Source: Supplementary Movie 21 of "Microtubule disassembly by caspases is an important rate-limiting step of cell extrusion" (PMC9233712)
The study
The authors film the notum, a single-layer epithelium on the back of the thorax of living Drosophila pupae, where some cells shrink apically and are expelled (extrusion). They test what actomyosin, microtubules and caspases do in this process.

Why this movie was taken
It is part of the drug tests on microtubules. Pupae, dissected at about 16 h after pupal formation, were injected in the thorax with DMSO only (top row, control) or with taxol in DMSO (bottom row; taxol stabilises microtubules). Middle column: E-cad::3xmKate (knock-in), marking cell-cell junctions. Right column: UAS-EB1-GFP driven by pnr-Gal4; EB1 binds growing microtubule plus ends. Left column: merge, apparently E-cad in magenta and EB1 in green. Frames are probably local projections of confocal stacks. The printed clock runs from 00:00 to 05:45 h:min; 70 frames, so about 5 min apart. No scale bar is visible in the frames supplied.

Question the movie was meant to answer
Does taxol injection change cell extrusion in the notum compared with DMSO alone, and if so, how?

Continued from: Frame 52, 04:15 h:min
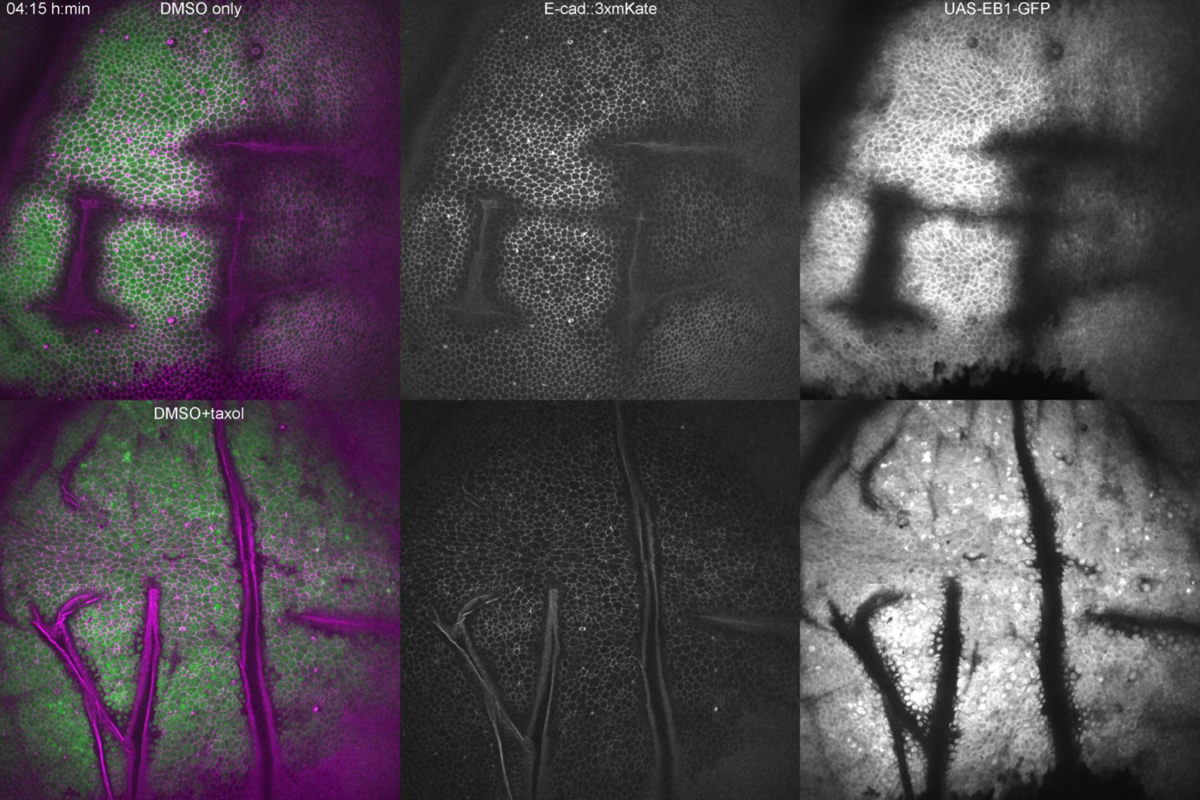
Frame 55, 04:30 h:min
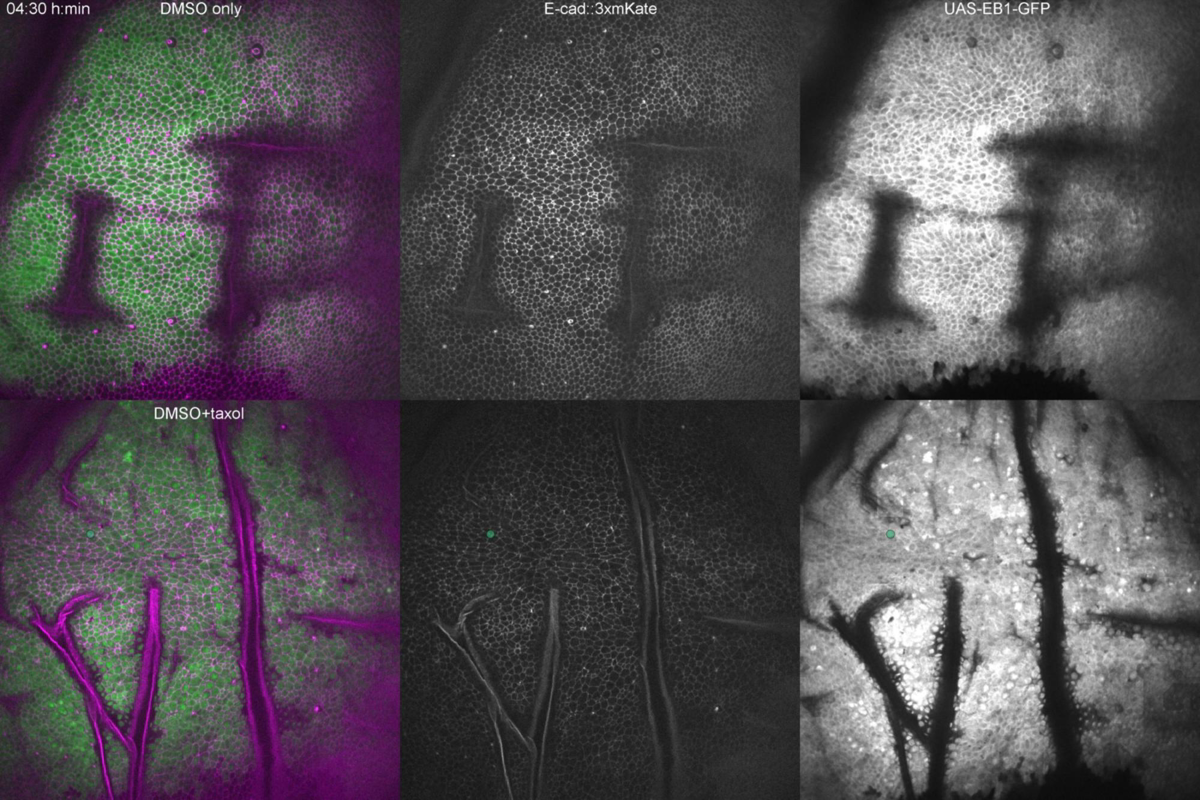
Both epithelia probably shed one more cell each while staying sealed. The control has a single tag at 04:20, near the midline and anterior to the longitudinal band. Its apex had shrunk by about 60% over the preceding 40 to 50 minutes, and closed E-cad polygons and EB1 outlines fill the site by 04:25, so the tag falls as neighbours finish meeting over the departing cell. The taxol sheet gains one at 04:30, slightly lateral to the midline and well anterior to the transverse fold. The tally is now about 17 to 9. Cells with stabilised microtubules can therefore still extrude late in the movie, but hidden areas leave any rate difference uncertain.

The control's cuticle-like ridges fade mainly between 04:15 and 04:20, as packed cells reappear along the band edges and the posterior bristle sockets become visible again. Those cells and sockets had persisted unseen, which supports depth or cover over tearing.

The taxol anterolateral EB1 clump has now been bright in place for more than three hours, which favours a stable aggregate over a spindle.

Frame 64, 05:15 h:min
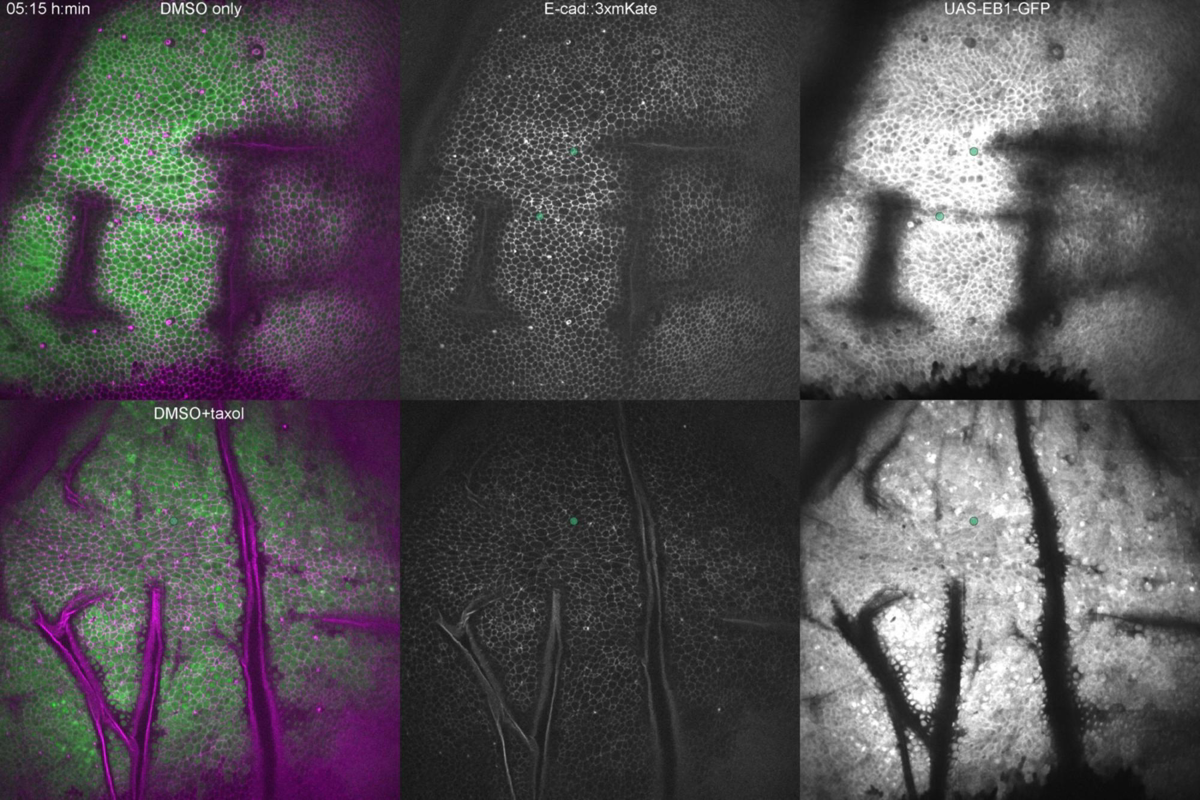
The control epithelium enters its busiest spell of extrusion yet, and the taxol sheet keeps shedding cells too. The control gains nine tags, all near the midline: one each at 04:40 and 04:45, three at 04:50, one each at 04:55 and 05:05, and two at 05:15, one on each side of the midline. The taxol sheet gains four: two at 04:35 near the midline and one each at 05:05 and 05:15, all anterior to the transverse fold; the last lies on the side of the midline away from the converging folds. The tally becomes about 26 to 13.

Several control cells can be watched collapsing, losing about two-thirds of their apical area over 25 to 40 minutes before the tag, and closed polygons then fill the sites. Under taxol, one 04:35 tag sits on a spot already bright with E-cad about an hour earlier. A drawn-out final closure is one reading, but the dim junctions hide the apex. The counts fit stabilised microtubules making extrusion rarer without preventing it, possibly by resisting apical shrinkage. Differences between pupae and hidden cells remain alternatives.

Under taxol, packing, rounded EB1 profiles and scattered bright clumps barely change.

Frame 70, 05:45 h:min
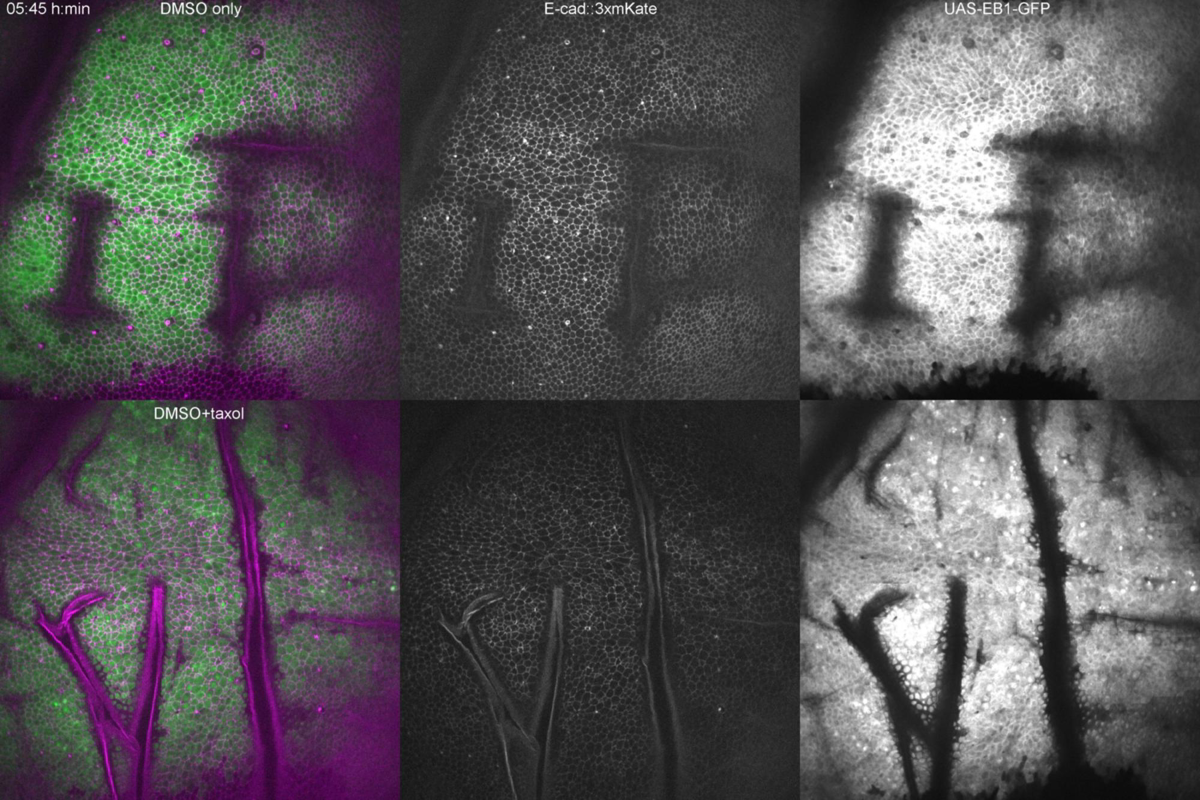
Both epithelia shed two more single cells and then enter a short lull. The taxol sheet gains one tag at 05:20, just anterior to the transverse fold, and another further anterior at 05:25. At the first of these, junctions draw into a bright E-cad vertex over the preceding 40 minutes. The control gains one at 05:25 and one at 05:30; both cells lose about 70% of their apical area over the 35 to 45 minutes before the tag. Closed E-cad polygons fill the control sites by 05:45, so neighbours have sealed each exit.

The final tally is about 28 to 15. Cells can therefore extrude, and their neighbours close over them, with taxol present. A lower rate is possible, but with one pupa each and different hidden areas, the movie does not establish it. The speed of constriction under taxol is also untested, because its dim junctions do not let single apices be measured as in the control.

Under taxol, packing, rounded EB1 profiles and scattered bright clumps persist, while a streak posterior to the transverse fold loses most of its E-cad-channel ridge and its EB1-poor area narrows, probably reflecting changed cover or depth.

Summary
The notum is a single epithelial sheet that sheds scattered cells while E-cad junctions keep it sealed. The author tags, which I take to mark extrusions, appear from 00:40 in the control and 01:20 under taxol, then recur singly or in small groups, often near the midline, until 05:30 and 05:25. In the control, many tagged apices can be seen shrinking, typically losing about two-thirds of their area over 25 to 45 minutes before the tag (04:20, 04:40, 05:25, 05:30). Neighbours then meet at a bright E-cad point and closed polygons follow, so tags mark the end of apical constriction. E-cad also gathers at taxol sites before their tags (02:05, 05:20).

Under taxol, the curved EB1 bands seen at 00:00 and 00:50 give way to scattered bright clumps and rounded EB1-filled profiles, and by about 02:30 EB1 hardly follows the cell outlines. The control keeps an even meshwork that does. Sudden losses of E-cad or EB1 signal (control 00:25, 00:45, 02:30, 03:45, 04:15; taxol 04:05) recovered largely or partly with packing intact, often within five to ten minutes, so they reflect depth or overlying cuticle rather than tearing.

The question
The movie answers this partly. Taxol does not abolish extrusion: tags appear in the taxol sheet from 01:20 to 05:25, and it stays sealed. Extrusion may become rarer, with about 15 tags against 28 in the control, although the central fields hold similar numbers of cells (within about 10%). That would fit a model in which microtubules must be dismantled before an apex can collapse, with stabilised ones resisting. The evidence is weak: one pupa each, unequal hidden areas, and a difference that chance alone could give about 7% of the time. EB1 shows no clear drop at tagged control cells, so this movie does not itself show microtubule loss. Control constriction is visible; its speed under taxol could not be measured, so slower extrusion is untested.

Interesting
1. Bright EB1 clumps accumulate under taxol by about 02:30, and one anterolateral clump stays bright in place from about 01:15 to 05:45. They could be cells arrested in mitosis, which would add a side effect to the drug test, or microtubule aggregates. Ordinary E-cad polygons over that clump, without one enlarged round apex, favour an aggregate. Confidence is high that they accumulate, low to moderate on identity. Test with His-RFP and phospho-histone H3.

2. Rounded EB1-filled profiles multiply along taxol folds between 00:50 and 05:45 and fill the wedge between converging folds. The sheet may be sampled deeper at fold edges, but E-cad polygons in the wedge stay sharp, so EB1 may be leaving the cell outline because of the drug. I hold both open, since the channels might be projected at different depths. Test with full z-stacks, a tubulin marker and a chitin stain, in several pupae per treatment.

3. Some tags come in adjacent pairs or within a few cells (control 00:40, 00:50, 02:00 to 02:05, 04:45 to 04:50; taxol 02:35). Neighbours might commit together before protective ERK signalling, which lasts about an hour in this tissue (PMC13687027), takes hold, but chance could suffice. Confidence is low. Test by tracking cells with caspase and ERK sensors against a randomised spatial model.

